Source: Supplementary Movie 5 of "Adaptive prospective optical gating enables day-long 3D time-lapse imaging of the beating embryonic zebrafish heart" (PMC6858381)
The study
The authors work on a light sheet microscopy method for time-lapse imaging of the beating heart in living zebrafish embryos. Brightfield images are analysed in real time to trigger each fluorescence image at one chosen phase of the heartbeat, so the beat itself is not meant to appear in the movie.

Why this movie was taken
It follows one stretch of normal heart development, around the completion of cardiac looping, in an uninjured embryo. The transgene flk1:mCherry (red) labels the endothelium lining blood vessels and heart chambers. The embryo was held in agarose at 23 °C and treated with phenylthiourea to block pigment. The single panel is a computer 3D surface rendering of z-stacks, so shading shows surface shape, not fluorescence brightness. Stacks (about 220 planes, 1 µm apart) were taken every 300 s. The printed clock runs from 48.0 to 71.8 hours post-fertilisation (hpf). Scale bar 30 µm. Individual structures are not labelled in the frames.

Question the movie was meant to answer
What, if anything, changes in the shape, size and arrangement of the endothelium-lined heart chambers over this period?

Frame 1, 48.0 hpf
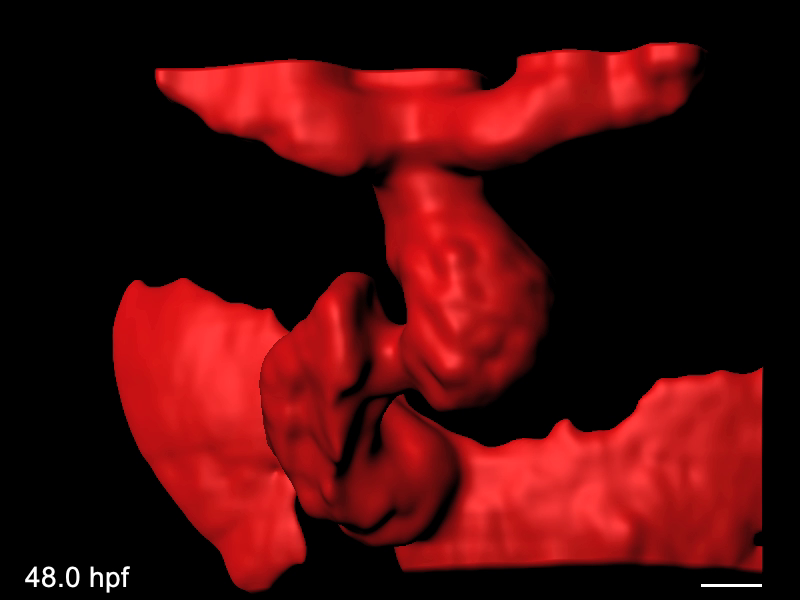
The system is the endocardium, the endothelial lining of the two-chambered embryonic heart, with its connecting vessels. In zebrafish, venous blood enters the atrium, passes through the atrioventricular canal into the ventricle, and leaves by the outflow tract toward the pharyngeal arch arteries. Flk1:mCherry marks only the lining, so myocardium and cardiac jelly are unseen.

From its connections, I read the rounded chamber as the ventricle, tapering into the outflow tract and joining the transverse arterial vessels. A narrow neck, probably the atrioventricular canal, links it to the creased chamber, the atrium. The broad sheets on either side are probably the common cardinal veins, which spread over the yolk at this age.

At 48 hpf looping is well advanced: the chambers are distinct and already partly side by side rather than in one line. The ventricular lining is full and gently dimpled, perhaps foreshadowing trabeculation, while the folded atrial lining suggests that the chosen phase catches the atrium emptied and the ventricle filled. Holding that phase fixed lets slow remodelling be separated from pumping. The movie now tests whether the chambers grow, change shape or shift relative to each other as looping finishes, and whether the veins remodel alongside them.

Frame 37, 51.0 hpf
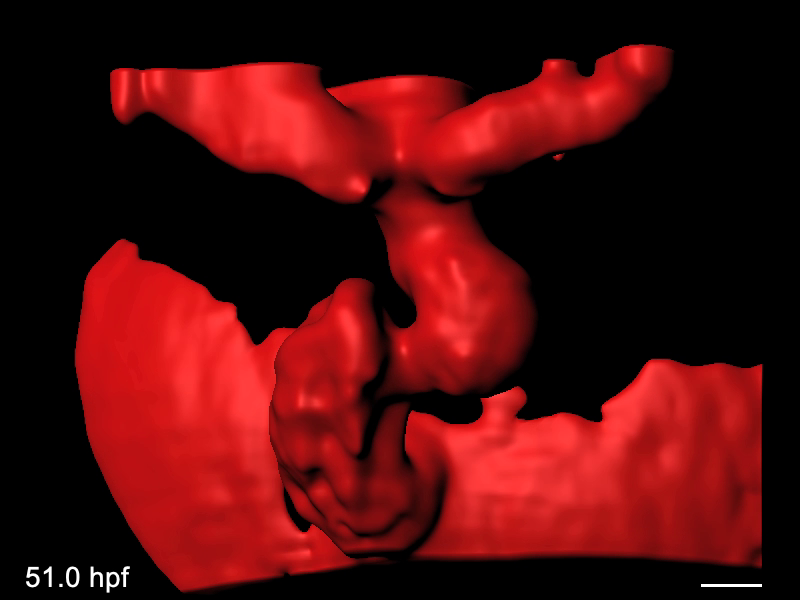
The ventricle becomes more compact and more strongly bent, as expected of a heart finishing looping, while keeping its basic arrangement with the atrium. Its lining loses the fine dimples, narrows slightly and curves more sharply between outflow tract and atrioventricular canal. Because the earlier dimples smooth out, they are weak evidence for trabeculation.

Much of the ventricular narrowing comes within the first half hour and then levels off, so a small shift in trigger phase or settling after mounting could contribute. The arterial junction moves toward the ventricle more gradually, and its side branches splay into a V. Bending probably reflects unequal myocardial cell-shape change along the inner and outer curvatures, with the endocardium following, but those cells are unseen here.

The atrial lining stays folded and its lower lobe narrows. The presumed cardinal veins, split beneath the atrium at 48.0 hpf, become one continuous sheet by 48.5. The margin beside the atrium then draws back after about 49 hpf and a small gap opens there from 49.3, perhaps early venous remodelling. The speed of the first closure and the sheet's fluctuating edges make unstable signal in a thin wall at least as likely.

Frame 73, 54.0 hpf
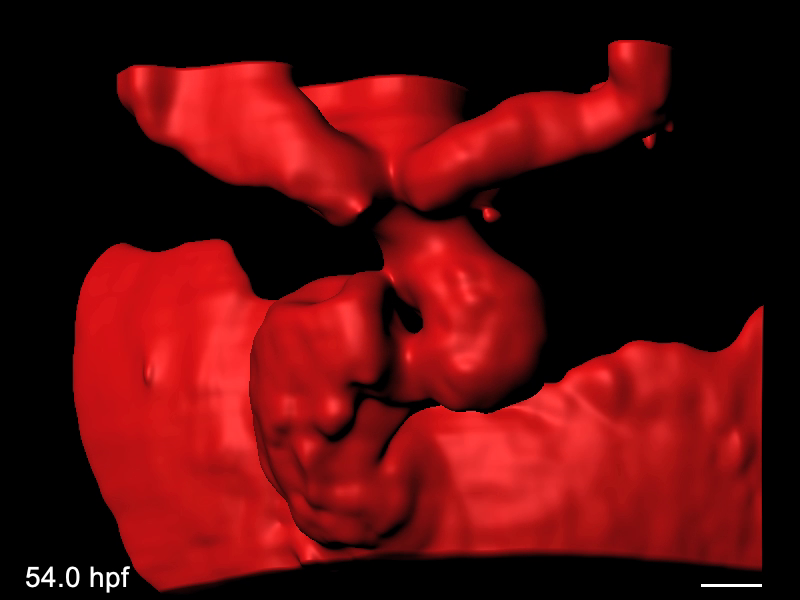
The atrium enlarges beside the ventricle, so the two chambers pack closer together as looping proceeds. Its upper lobe broadens gradually, mostly after 52 hpf, and its lining becomes smoother while the lower lobe stays folded. Growth, or fuller filling at the chosen phase, could explain this; the lining alone cannot separate them.

The atrium's upper end reaches the ventricle near the outflow tract by about 53 hpf, enclosing the cleft along the inner curvature. This is probably close apposition merged by the rendering, since a new opening between the lumens would bypass the atrioventricular canal. The ventricle changes little in size but shifts slightly toward the venous sheets, and the arterial branches follow, deepening their V.

The presumed cardinal veins extend beside the atrium and below the ventricle, filling notches in their margins. The gap beside the atrium closes, reopens around 52.5–53 hpf and closes again, so my earlier suggestion of venous withdrawal does not hold; unstable signal in a thin wall is likelier.

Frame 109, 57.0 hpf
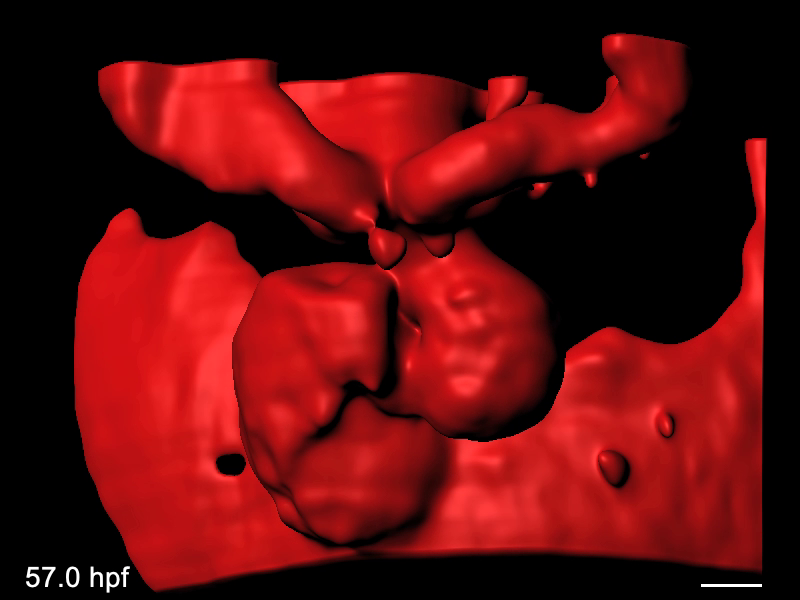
Both chambers expand and fill out against each other, and the atrium changes most. Its lower lobe, still folded at 54 hpf, rounds out between about 54.3 and 55.5 hpf and then holds its shape, while the upper lobe broadens outward. The ventricle grows more slowly, its outer curvature bulging toward the presumed cardinal vein. Trigger drift alone would more likely fill one chamber at the other's expense, so their joint enlargement favours growth (probably endocardial cell spreading or division under blood pressure), although brighter signal could also inflate the rendered surface, and so quick a rounding of the lower lobe could be fuller filling. The smoother atrial lining weakens my reading of a consistently emptied atrium.

The cleft along the inner curvature shrinks to a slit by about 56 hpf, as the atrium comes to lie more closely beside the ventricle, consistent with late looping.

The arterial side branches lengthen slightly, and a small vessel behind one persists from about 54.1 hpf, either newly grown or newly detectable. The vein's far margin extends upward, while its gaps come and go, still fitting unstable signal. The ventricle carries a few small surface marks by 57.0 hpf, not yet evidence of trabeculae.

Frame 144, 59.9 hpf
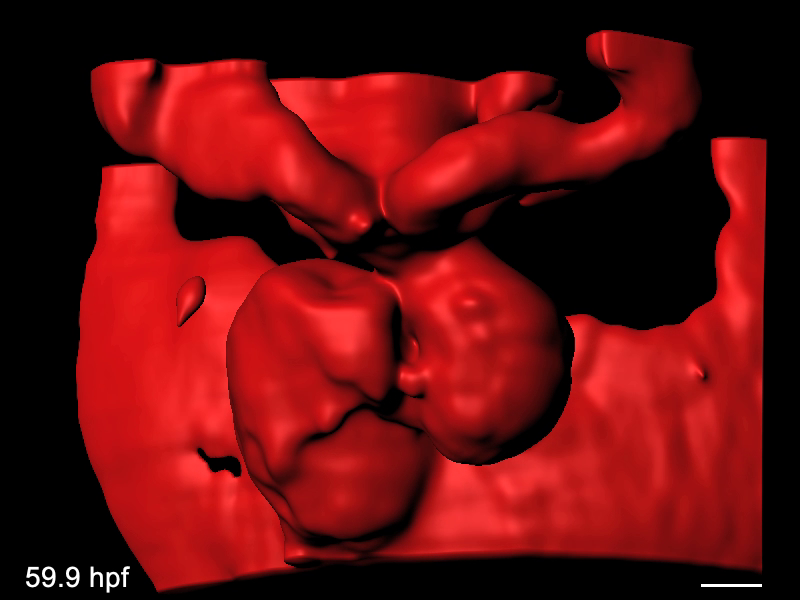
The ventricle now outpaces the atrium. Its free end moves about 12 µm, mostly after 58.5 hpf, while the arterial junction follows by only about 4 µm, so the ventricular lining lengthens as well as shifting. Its outer curvature bulges slightly. The upper atrial lobe widens only a little and the lower lobe narrows, so the earlier joint expansion has not continued; a small phase shift is therefore harder to exclude, although the sustained change favours ventricular growth or ballooning.

As the ventricle extends alongside the lower atrial lobe, the groove at the presumed atrioventricular canal sharpens. This separation of the chambers is consistent with late looping and canal constriction. Two small marks, one above the other, persist on the ventricular face and are shaded like raised bumps rather than pits.

The presumed cardinal vein beside the atrium sends a margin upward from 57.5 hpf that persists as a column, probably real venous extension or a strengthening signal. Its gap beside the atrium enlarges by 58 hpf, lasts over an hour, then largely closes, so lasting withdrawal remains unsupported. The small vessel behind the arterial branch persists and broadens, favouring a true vessel.

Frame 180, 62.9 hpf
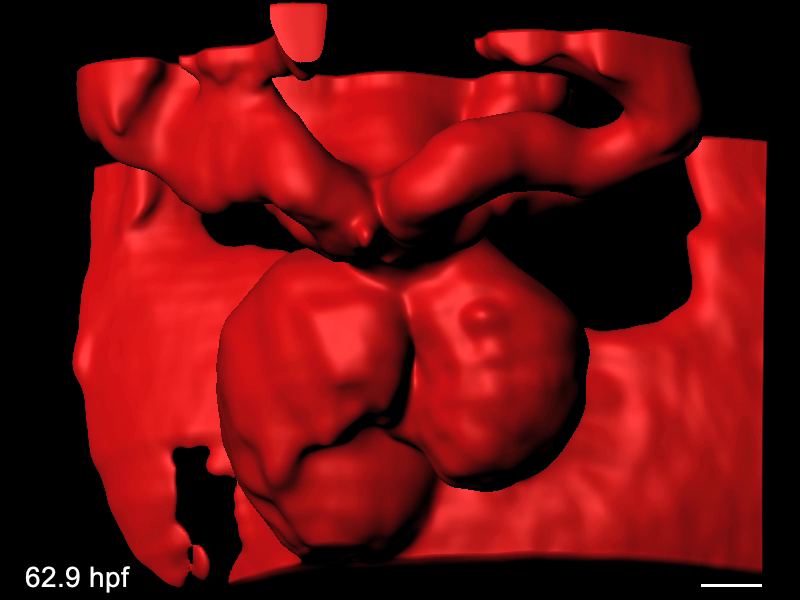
The ventricle keeps growing and swings further alongside the atrium. Its free end extends another 12 µm or so from the outflow tract, steadily through the interval, and its outer curvature bulges about 8 µm, rather more after 61.4 hpf than before. The atrium widens more modestly and its upper lobe rounds out. Both chambers are again enlarging together, so growth fits better than phase drift. The cleft between them straightens into a narrow groove and their contact near the outflow tract broadens, as expected if late looping packs the chambers side by side. The two small ventricular marks persist while other surface bumps come and go; trabeculation remains unproven.

The vein beside the atrium closes its gap at 60.4 hpf, but it is open again by 60.7, larger by 61.4 and still open at 62.9. That makes the withdrawal I had discounted more plausible; elsewhere, these veins narrow during later development. Thin-wall signal loss remains possible.

The arterial arms gain connections from about 61.9 hpf. On the atrial side the raw projections of the same stacks (Supplementary Movie 4) show the source: a vessel from the head, already faintly labelled earlier, brightens as its visible end nears the arm. Sprouting from the arm is therefore unlikely there. The far end of the other arm also extends, by growth or strengthening signal.

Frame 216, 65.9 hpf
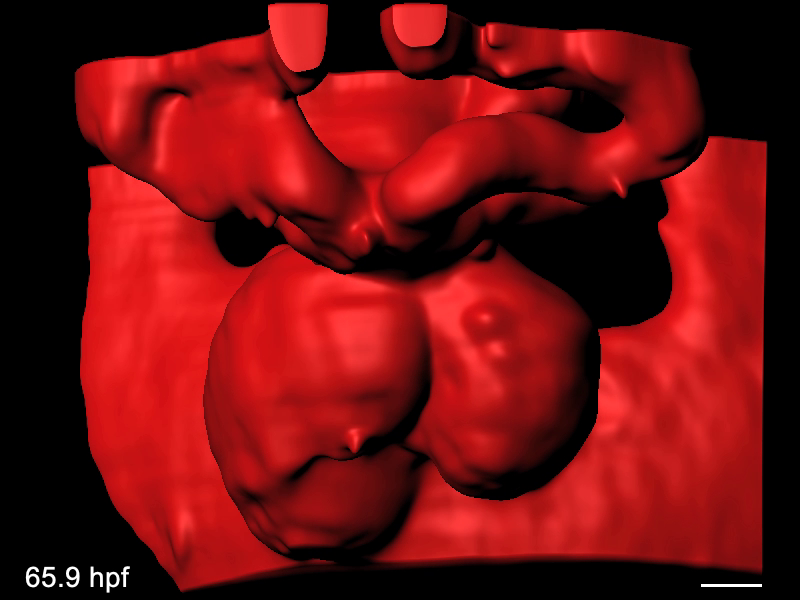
The atrium now grows more than the ventricle and wraps across it, so the chambers overlap as well as lying side by side. The upper atrial lobe widens steadily, by about 5 µm outward and 9 µm toward the ventricle, closing much of the visible cleft. It also bulges over the lower lobe, whose exposed part shrinks, so the fold probably reflects bending as well as incomplete filling. The ventricle gains only about 5 µm at its outer curvature and free end. This slow joint enlargement still favours growth over phase drift.

The two marks on the ventricular face persist, the upper one the clearer, and they move with the wall as the ventricle shifts. That makes real surface relief likely; early trabeculation is one possibility, but two marks are weak evidence.

The vein's gap beside the atrium fluctuates and closes by 65.9 hpf, so the withdrawal I revived last time again lacks support. Beside the ventricle, the other vein's margin advances steadily, suggesting spreading or strengthening signal. A second vessel, cut off at the volume's edge, persists from about 63.2 hpf. The raw projections (Supplementary Movie 4) show it faintly for hours beforehand and steadily brightening, so it becomes detectable rather than sprouting abruptly.

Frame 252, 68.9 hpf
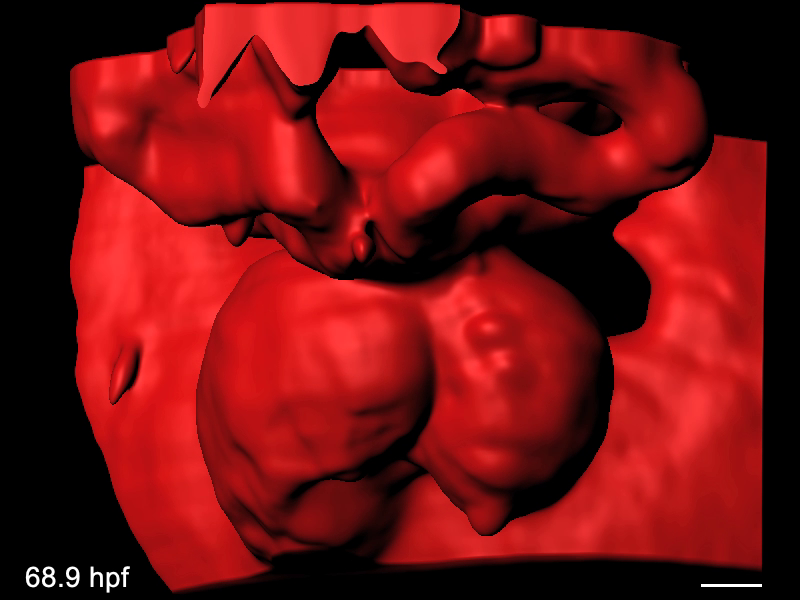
Both chambers keep enlarging slowly, and now the ventricle again gains more. Its outer curvature bulges about 6 µm, and its free end lengthens by a similar amount by 68.4 hpf, without the atrium shrinking, which still favours growth over phase drift. A nipple on the ventricle's free end appears from 68.6 hpf but is missing at 68.8, so it is probably surface noise.

The upper atrial lobe bulges further over the lower one, whose exposed part shrinks and wrinkles, so the atrium is probably still bending as it packs against the ventricle. Both ventricular marks persist, strengthening the case for real relief; at 28.5 °C, trabeculation begins around 60 hpf on the outer curvature (PMC8916774), but two marks do not prove it and this cooler embryo should lag.

Beside the ventricle, the presumed vein's upper margin advances about 20 µm, fitting spreading or strengthening signal. The gap beside the lower atrial lobe stays closed, and a separate opening, between the top of the atrium and the arterial arm, closes gradually by 68.9. An arterial branch touches its neighbour by about 68.4 hpf, by anastomosis or merged rendering; the broad fusion above lies at the volume's cut edge.

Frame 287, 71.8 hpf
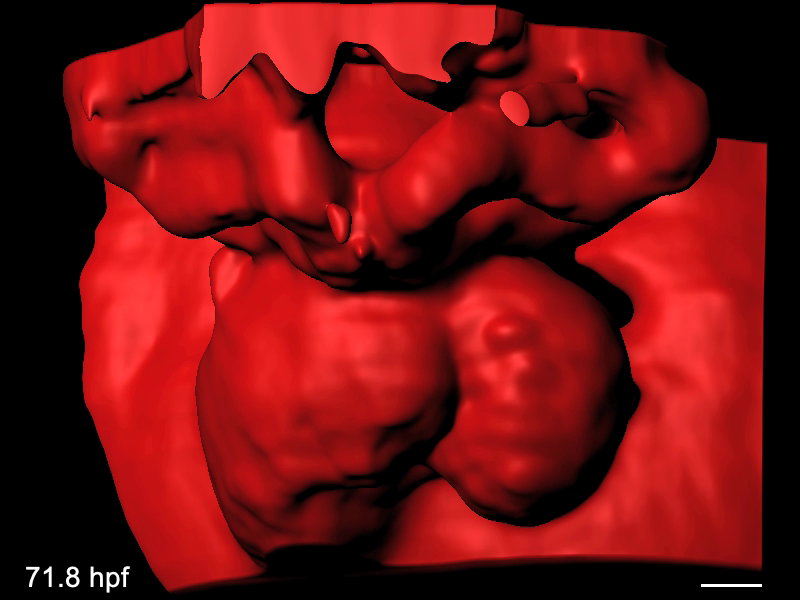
The atrium now leads the change. Its upper lobe pushes about 11 µm across the ventricle, half of it in the last hour, while its outer wall stays put. The ventricle's outer curvature shifts about 8 µm away and its free end barely lengthens, so the ventricle is probably displaced and overlapped more than enlarged. Atrial growth fits, but fuller filling could contribute to so late a shift. The atrial lobes also blend across a softer fold.

The ventricular nipple is gone by 69.0 hpf and flickers back only between 71.0 and 71.5, confirming surface noise. The two ventricular marks persist and move with the wall, which supports real relief but still does not prove trabeculae.

The vein beside the ventricle advances toward the arteries, narrowing the space between them, while the gap beside the atrium stays closed. The arterial contact persists, favouring a stable junction, though merged rendering remains possible. A vessel cut by the volume's edge appears by 69.2 hpf and stays, probably newly in view.

Over the whole movie, the chambers enlarge and pack side by side, as expected when looping finishes.

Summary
Blood enters the atrium, passes through the atrioventricular canal into the ventricle and leaves by the outflow tract. Flk1:mCherry shows the endothelial lining of this path; I inferred chamber identities from its connections. At 48.0 hpf the ventricle tapers into a visible outflow neck, and a narrow canal joins it to a small, folded atrium. By 54.0 hpf the ventricle is compact and bent, and the atrium is broader and close beside it. The lower atrial lobe rounds out by 55.5 hpf, and by 60 hpf both chambers are fuller, the cleft between them is a slit and the groove at the presumed canal is sharper. From 60 to 66 hpf the ventricle extends further alongside the atrium, and the upper atrial lobe bulges across it and over the lower lobe. By 71.8 hpf two large chambers lie side by side and overlap. The presumed cardinal veins spread around them, and vessels from the head join the arterial arms. Growth under blood flow and pressure, with myocardial bending, probably drives this, but none of these causes was observed.

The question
The movie answers largely: arrangement and shape clearly change, and both chambers very probably enlarge. Comparing 48.0, 59.9 and 71.8 hpf, loosely connected chambers become closely packed and overlapping, as expected when looping finishes. The atrium changes from folded to full, its upper lobe more than doubling in width from about 55 to 130 µm. The ventricle becomes rounder and moderately wider. Its free end moves nearly 60 µm, but the arterial junction moves about as far, so much of this is displacement rather than lengthening. Raw projections of the same stacks from another direction (Supplementary Movie 4) support growth: the two chambers together widen from about 130 µm at 51 hpf to 200 µm, and the ventricle also deepens along the axis hidden here, from roughly 50 to 80 µm. Other light sheet work finds both chambers' filled volumes rising between 2 and 3 days (PMC8221393). Filling, trigger-phase drift and brighter signal could still exaggerate size. This is one embryo, with no measured volumes or cell numbers.

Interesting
First, the visible outflow neck disappears as the arterial junction moves about 55 µm toward the ventricle, mostly by 60 hpf. The tract is not lost: in Supplementary Movie 4 it remains a bright bulb between ventricle and arteries, lying along this movie's line of sight. It has therefore probably tilted out of view, though some shortening is possible. Rotated views of the volume would separate these.

Second, two small marks, shaded like raised bumps, persist on the ventricular lining from about 57 to 71.8 hpf and move with the wall. They could be endocardial outpocketings toward the muscle, which elsewhere accompany early trabeculation on the outer curvature (PMC8916774). I am confident they are real relief, but less so of their cause, since development at 23 °C lags the nominal clock. Optical sections with a myocardial marker, and embryos lacking Erbb2 signalling, which trabeculation requires, would test this.

Third, the presumed cardinal veins extend overall while gaps beside the atrium open and close, often within minutes. The sheets could be spreading as cells migrate or divide, or their signal may strengthen, as it does in head vessels that appear here only hours after they are faintly visible in Supplementary Movie 4. I am moderately confident of the extension, but not of the gaps. Nuclear endothelial labelling and raw z-stacks would distinguish cell movement from threshold effects.

